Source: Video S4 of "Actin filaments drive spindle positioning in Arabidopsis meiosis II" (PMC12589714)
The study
The authors ask what sets the position of the spindles in male meiosis II of Arabidopsis thaliana, where no cell wall separates the two spindles until late in division. In wild type a band of organelles lies between them. The jas mutant lacks the endomembrane protein JASON, and its organelle band is known to be disrupted. The authors compare wild type with jas.

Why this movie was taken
It is the jas live-imaging record, zoomed into one cell within an anther; companion videos show a whole-anther view and wild type. The plant carries TUB-GFP (green), which reports tubulin and so microtubules; chromosomes, actin and the organelle band are not labelled. Flower buds in agarose were imaged by light-sheet microscopy at 21°C. Z-stacks were taken every 45 s, and a single z plane was selected for the movie, with drift correction where needed. There is one panel, with parts of neighbouring cells around the central one. The printed clock runs from 0 to 315 min. Scale bar 2 µm.

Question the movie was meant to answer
How are the microtubule structures in a jas male meiocyte arranged, and how does their position change over time, if at all?

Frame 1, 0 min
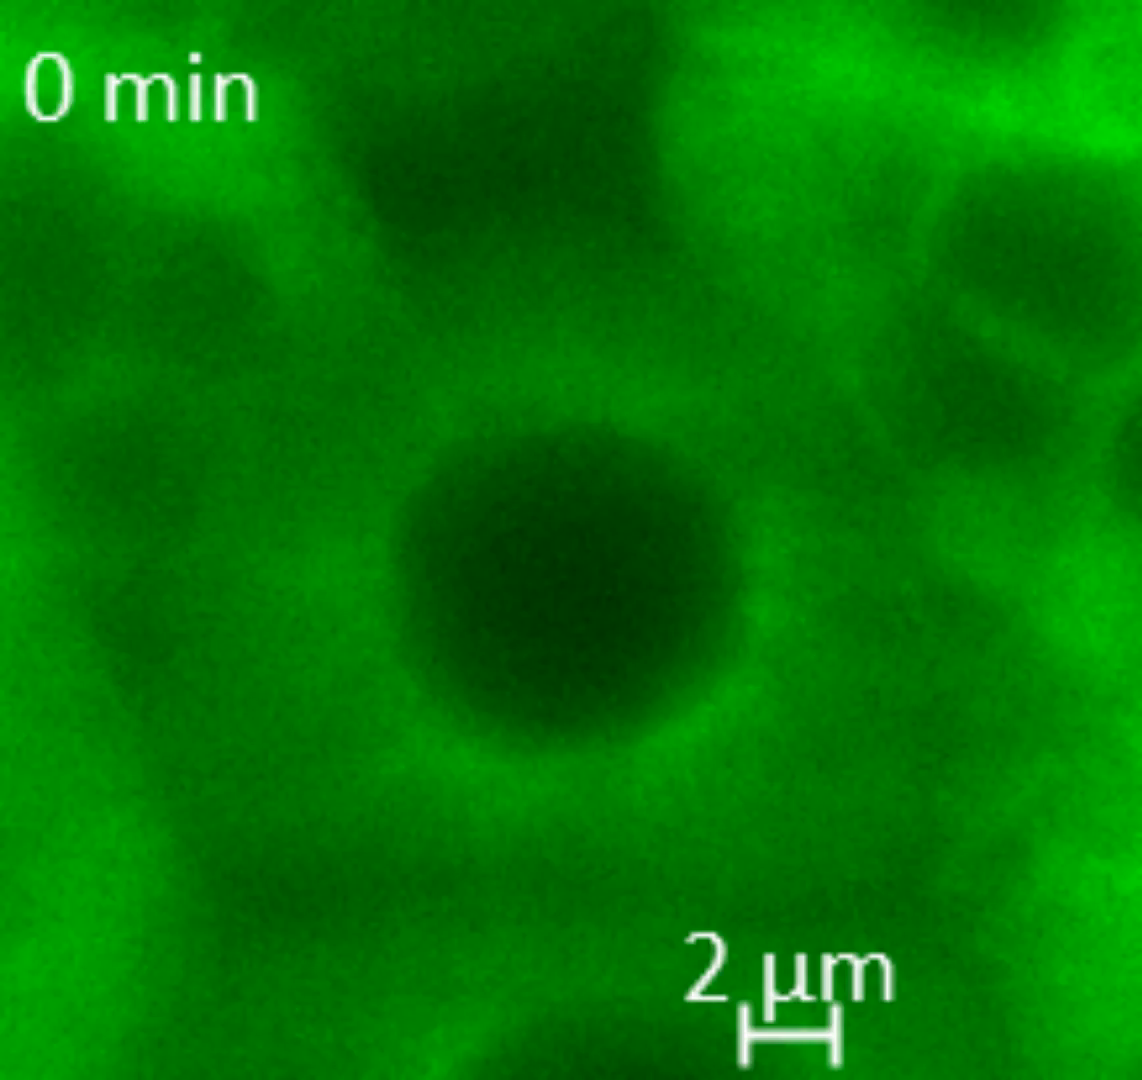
The central cell is a male meiocyte still in prophase I, probably late: its nucleus is intact and no spindle has formed. The nuclear envelope keeps TUB-GFP out, so the nucleus is a dark, rounded area about 7 µm across. Around it, tubulin is slightly enriched in a diffuse, uneven collar, strongest along part of the nuclear rim. In Arabidopsis meiocytes, microtubules come to surround the nucleus before its envelope breaks down (PMC6559805), and this collar probably reflects that, although single filaments are not resolved.

Plant meiocytes lack centrosomes, so microtubules nucleated around the nucleus and chromosomes must organise themselves into a bipolar spindle once the envelope breaks down. Arabidopsis then divides its chromosomes twice before building walls. Two meiosis II spindles therefore share one cytoplasm, normally with an organelle band between them, and their positions determine whether four separate nuclei form. In earlier work, loss of the band in jas let the two spindles move, giving tripolar or parallel spindles, and chromosomes from both then entered one unreduced cell (PMC5853252).

Without JASON the band is disrupted, so this cell tests whether the two spindles can stay apart without an intact barrier. The band itself is unlabelled and must be inferred. Nothing at this stage looks clearly abnormal.

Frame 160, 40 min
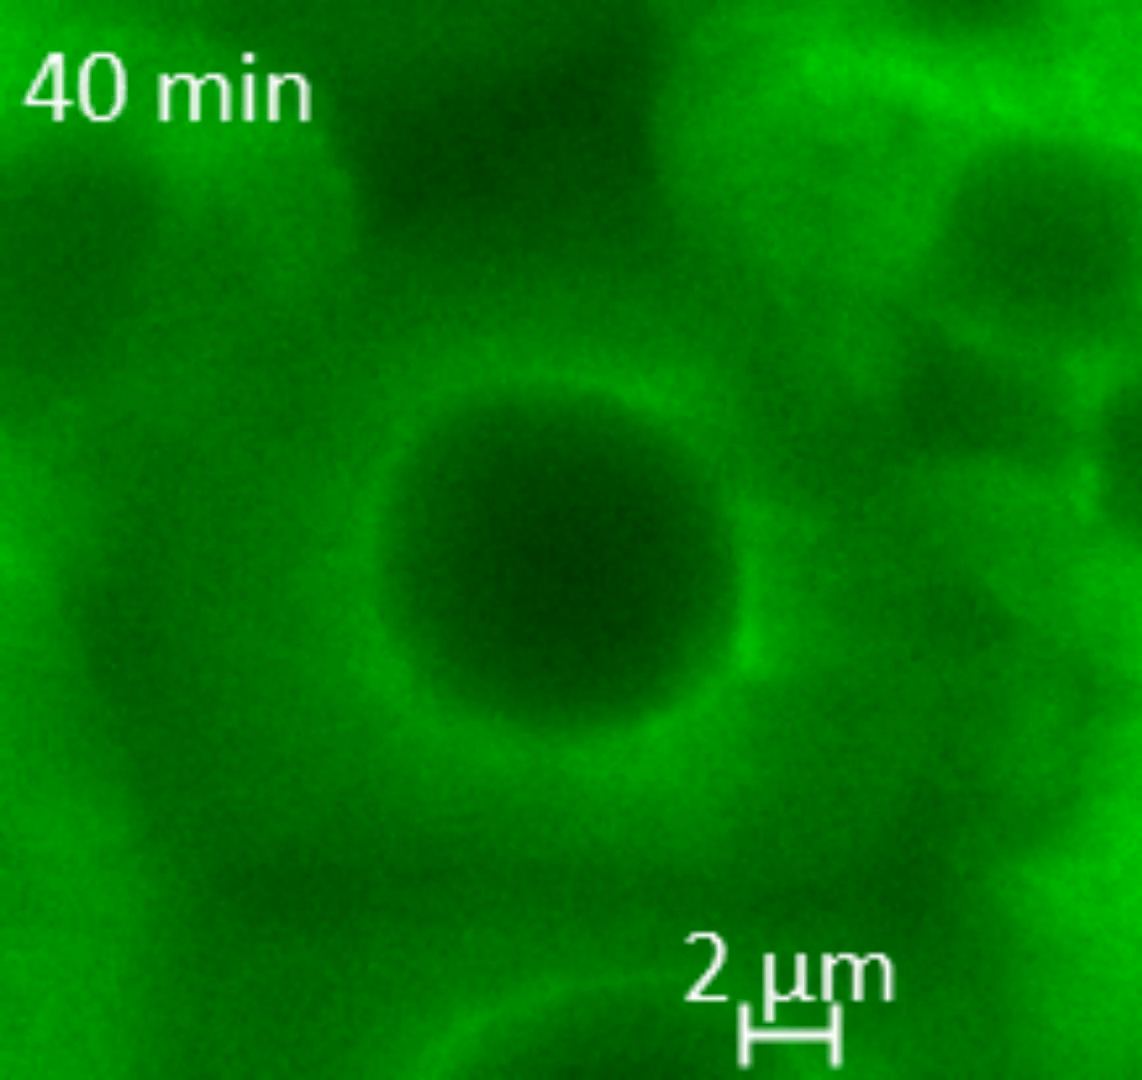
The meiocyte is still in prophase I, but it is concentrating microtubules around its nucleus in preparation for the first spindle. TUB-GFP, patchy along the rim at the start, now forms a nearly continuous collar with a sharper inner edge against the nuclear surface, including parts that were weak before. The build-up is gradual and uneven, with the brightest patches along one flank of the nucleus. The nucleus still excludes tubulin, so the envelope remains intact and the spindle cannot yet form inside.

The collar probably grows because nucleation shifts to the nuclear envelope, as known in plant meiocytes, with the new polymer drawing on cytoplasmic tubulin. A small change in focus could sharpen the rim too, but the gradual strengthening around most of the circumference favours real assembly. A neighbouring cell also shows a bright rim along its partly visible nucleus, consistent with meiocytes of one anther advancing nearly together. Loss of JASON has not visibly prevented this perinuclear gathering.

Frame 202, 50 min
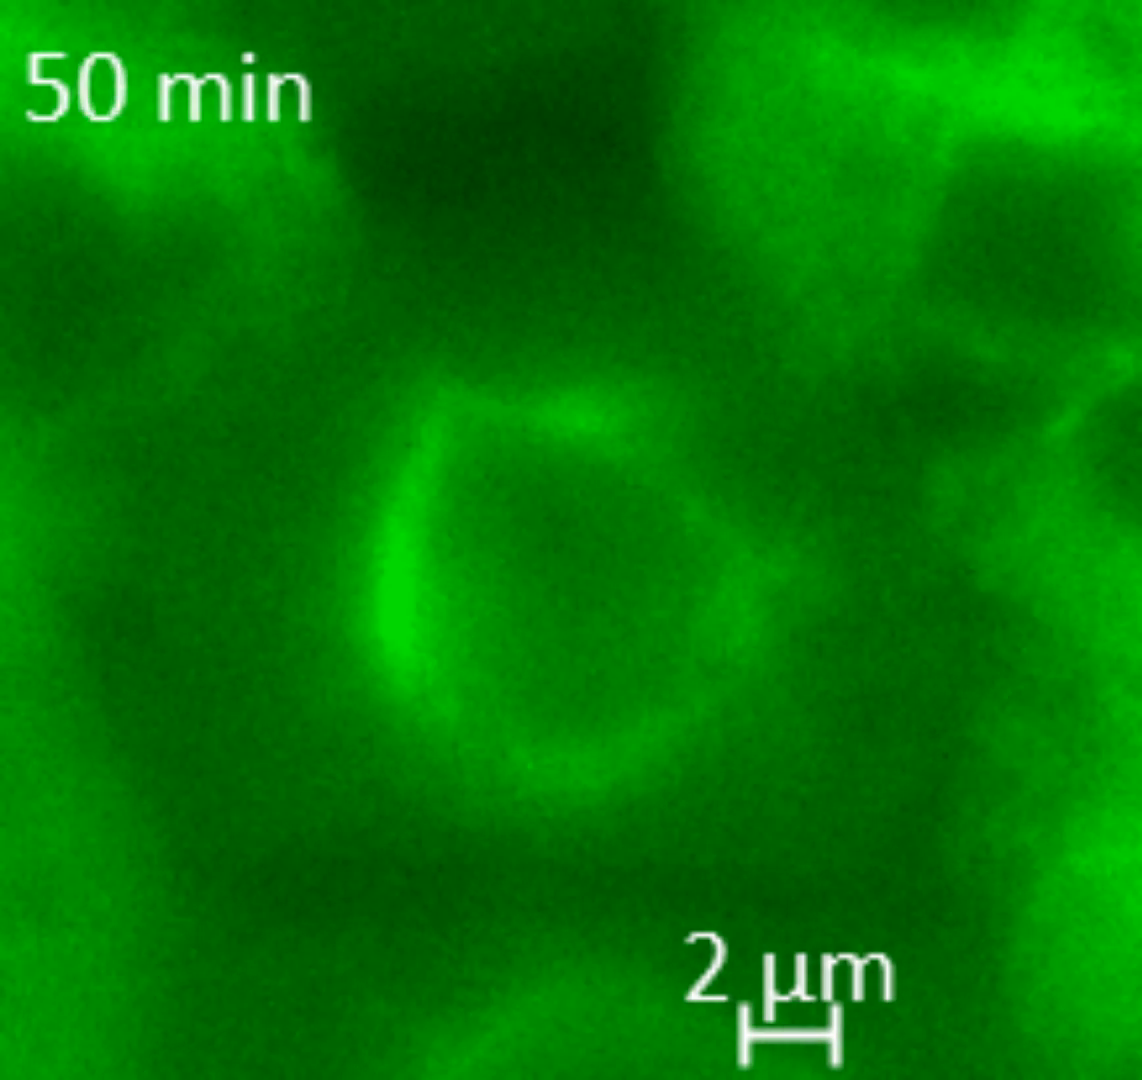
The meiocyte has broken down its nuclear envelope and left prophase I. Up to 49 min the nucleus stayed round and excluded tubulin, with a gathering of microtubules slowly building on one flank. By 50 min TUB-GFP has filled the former nuclear space to about the level of the cytoplasm, so free tubulin can now enter. The slow build-up thus ended in a switch taking a minute or two, as expected when rising CDK activity disassembles the envelope, though neither is labelled here.

At the same time the diffuse collar has condensed into thicker, straighter bundles, strongest on the side opposite that earlier gathering. They meet at angles, giving the round outline corners, while the surrounding cytoplasm dims as tubulin is probably drawn into polymer. These corners may be early foci from which motors and crosslinkers will select two poles, but no bipolar spindle exists yet. The cell below has also lost its dark nuclear interior, suggesting near-synchronous breakdown. Without JASON, entry into division I still proceeds.

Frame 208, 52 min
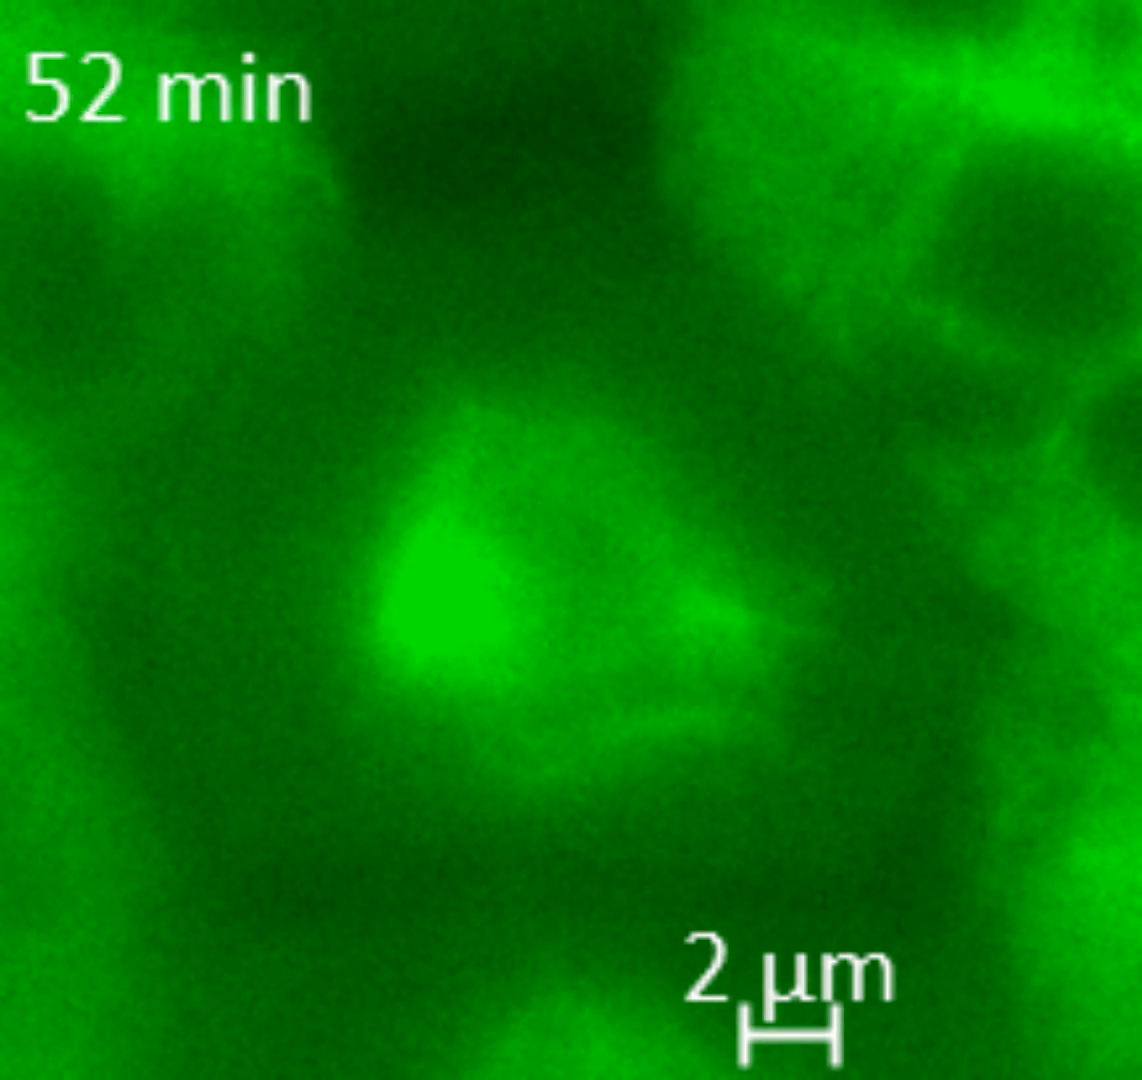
The meiocyte is turning its ring of microtubules into a lopsided early spindle. Within two minutes the thick bundle on one flank has swollen inward into a dense mass about 3 µm across, while across the former nucleus a smaller focus has drawn together, with short bundles radiating from it. TUB-GFP now also rises well above cytoplasmic level between them. Microtubules have therefore probably invaded the nuclear space, beyond the simple entry of free tubulin seen at breakdown.

The upper bundle has lost its definition as these two sites strengthened, as expected if motors and crosslinkers gather polymer into a few foci. Nucleation near chromosomes and branching from existing microtubules could drive such fast growth. Still, the large mass may be a forming pole or microtubules crowded around unlabelled chromosomes, and a single plane cannot decide. Its signal is saturated, so the imbalance cannot be measured. The cell below is also accumulating tubulin in a compact mass, in keeping with near-synchrony.

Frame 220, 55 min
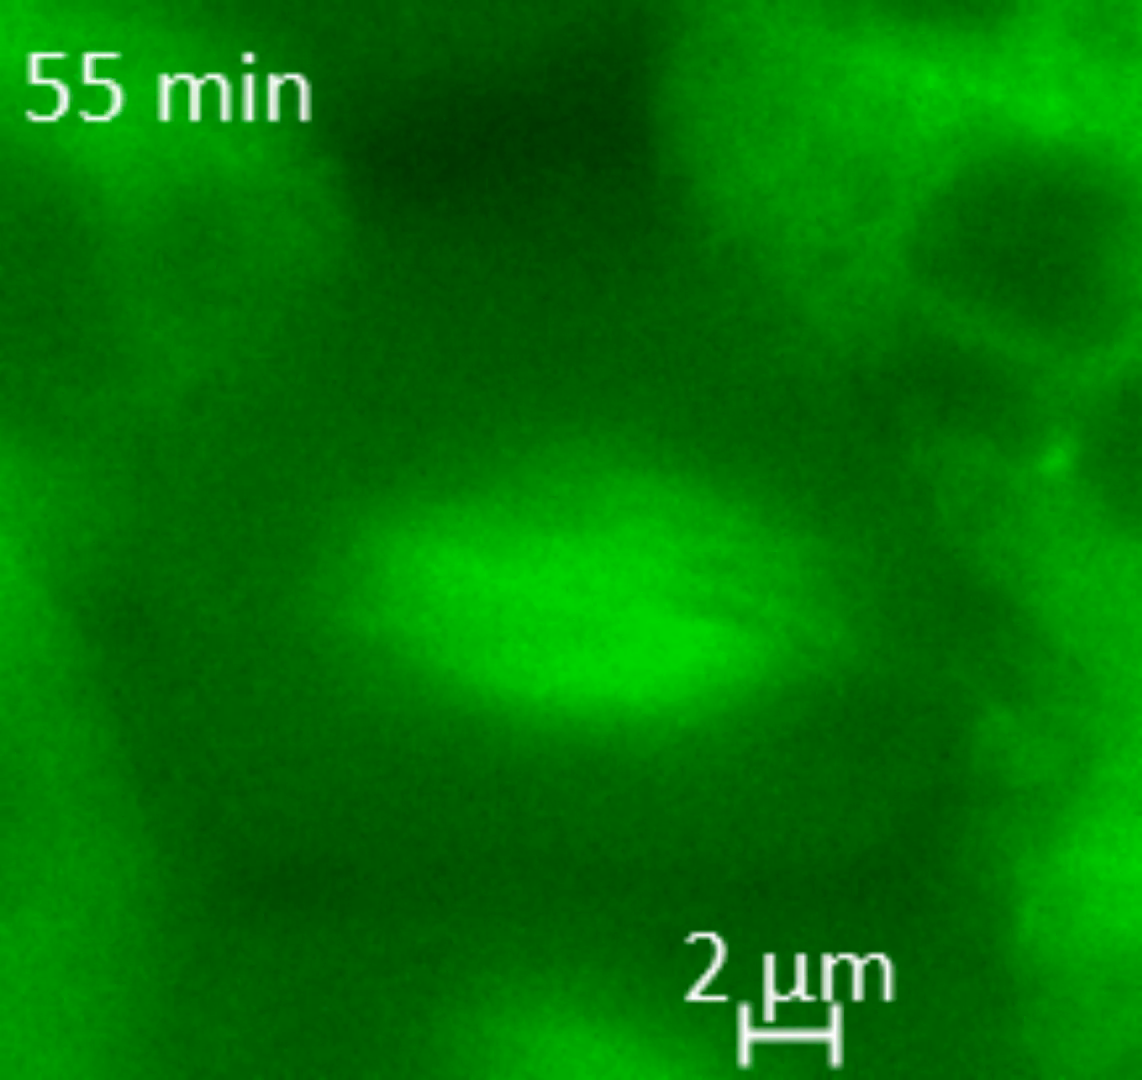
The meiocyte has resolved its lopsided array into a single bipolar spindle, the first of meiosis. Within about a minute the dense mass on one flank extended across the former nucleus and merged with the smaller focus opposite. The merged body, about 8 µm long, then tapered at both ends and lengthened to roughly 10 µm, while the remaining side bundles were lost or drawn in. The spindle axis follows the line joining those two sites, so the early asymmetry probably helped set its direction.

The densest tubulin moved from the flank to the middle and then spread out, which argues against that mass having been a fixed pole. Lengthwise fibres now show within the spindle, as expected if kinesins slide antiparallel microtubules apart and crosslinkers bundle them, although a slight focus change could also contribute to the dimming. Chromosome alignment cannot be judged. Bipolar assembly therefore proceeds without JASON, and with only one spindle, separation is not yet tested.

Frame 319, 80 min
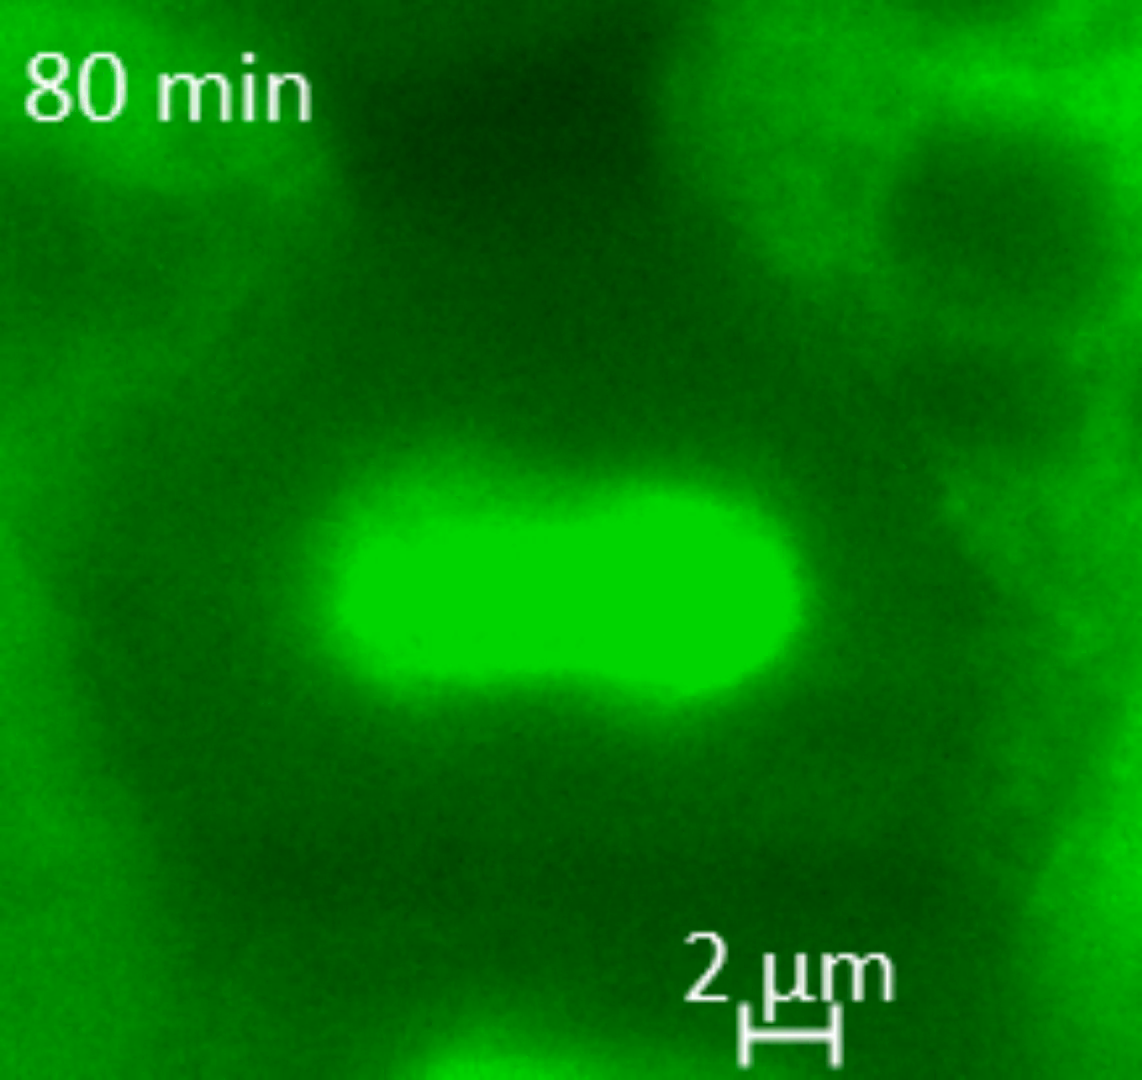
The meiocyte has held its first spindle for about 20 minutes and has now probably pulled homologous chromosomes apart, passing through anaphase I into telophase I. From 55 to 71 min the spindle stayed bipolar, stretched to about 13 µm and loosened into separate lengthwise bundles. Its tips were unequal and shifting, as expected of poles without centrosomes, although tilt through the plane could contribute.

Change then became fast. By 76 min the spindle had shortened and tubulin was piling up toward one end; by 80 min a dense, dumbbell-shaped array about 10 µm long filled the space. Neighbouring cells beside it did not brighten similarly, favouring real microtubule assembly or compaction. The broad ends may surround the two unlabelled chromosome sets, with the waist containing the interzonal array that plant meiocytes build after anaphase, but saturation hides any gap or fibre polarity.

The first division thus seems to proceed without JASON. The organelle band would normally gather between the two sets next.

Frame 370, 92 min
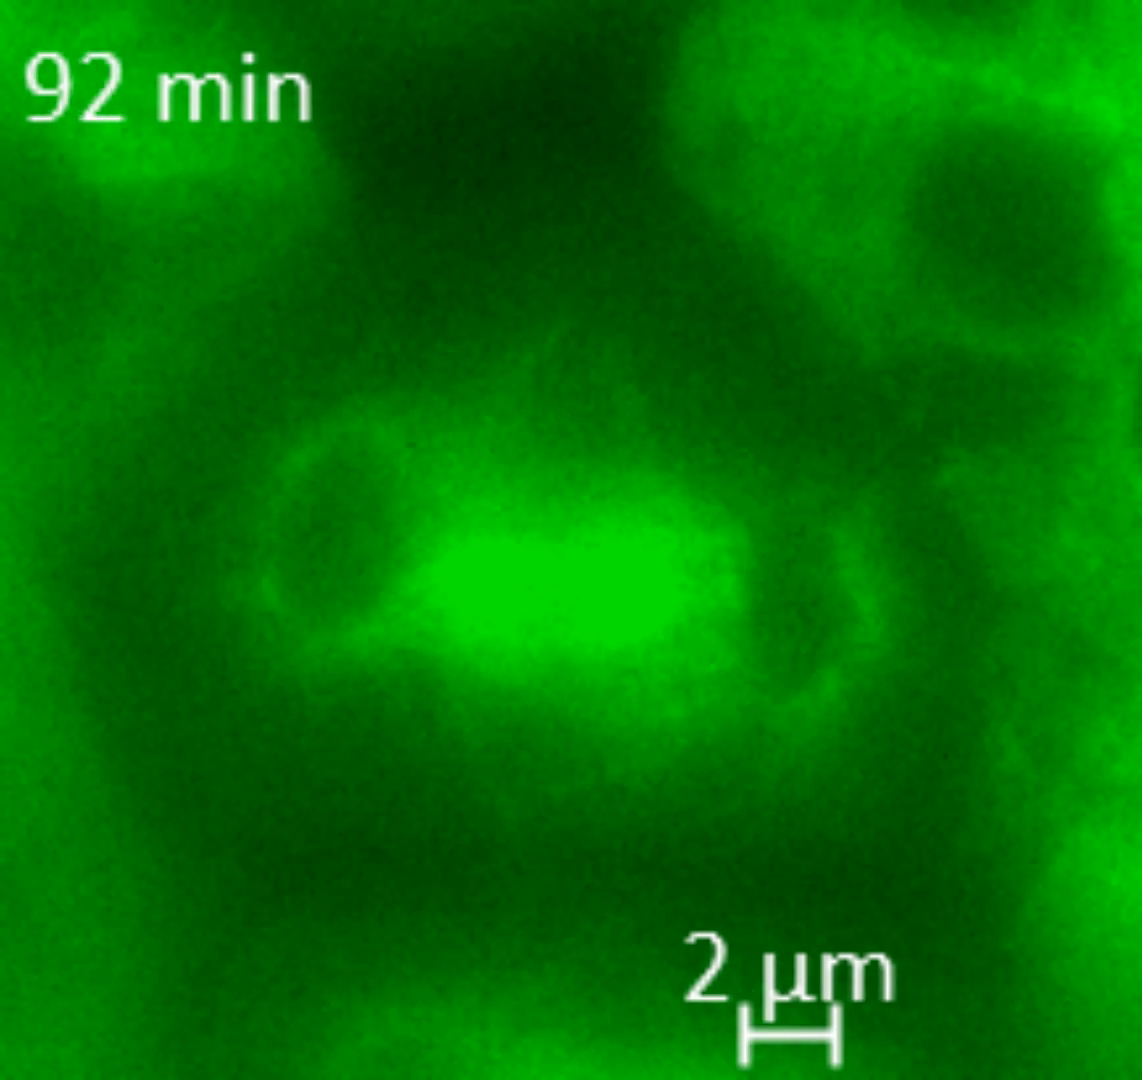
The meiocyte has finished its first division and is re-forming two nuclei, entering telophase I to interkinesis. A tubulin-poor pocket opened at one end of the dense array by 82-84 min, and a counterpart emerged more gradually at the other. By 92 min both are rimmed by microtubules, with centres nearly 10 µm apart. The pockets probably began as compact chromosomes excluding TUB-GFP, then became nuclei sealed by new envelope. This strengthens the inference of anaphase I and places the chromosome sets at the ends of the earlier dumbbell.

The dense array between them is therefore the interzonal array. Its saturated core steadily shortened from about 10 to 6 µm, then dimmed by 92 min as fainter fibres spread around it. Depolymerisation probably frees tubulin for arrays nucleated on the nuclear surfaces, although direct transfer cannot be shown.

No dividing wall is evident, as expected. The two nuclei separate normally without JASON so far; whether they stay apart is the coming test.

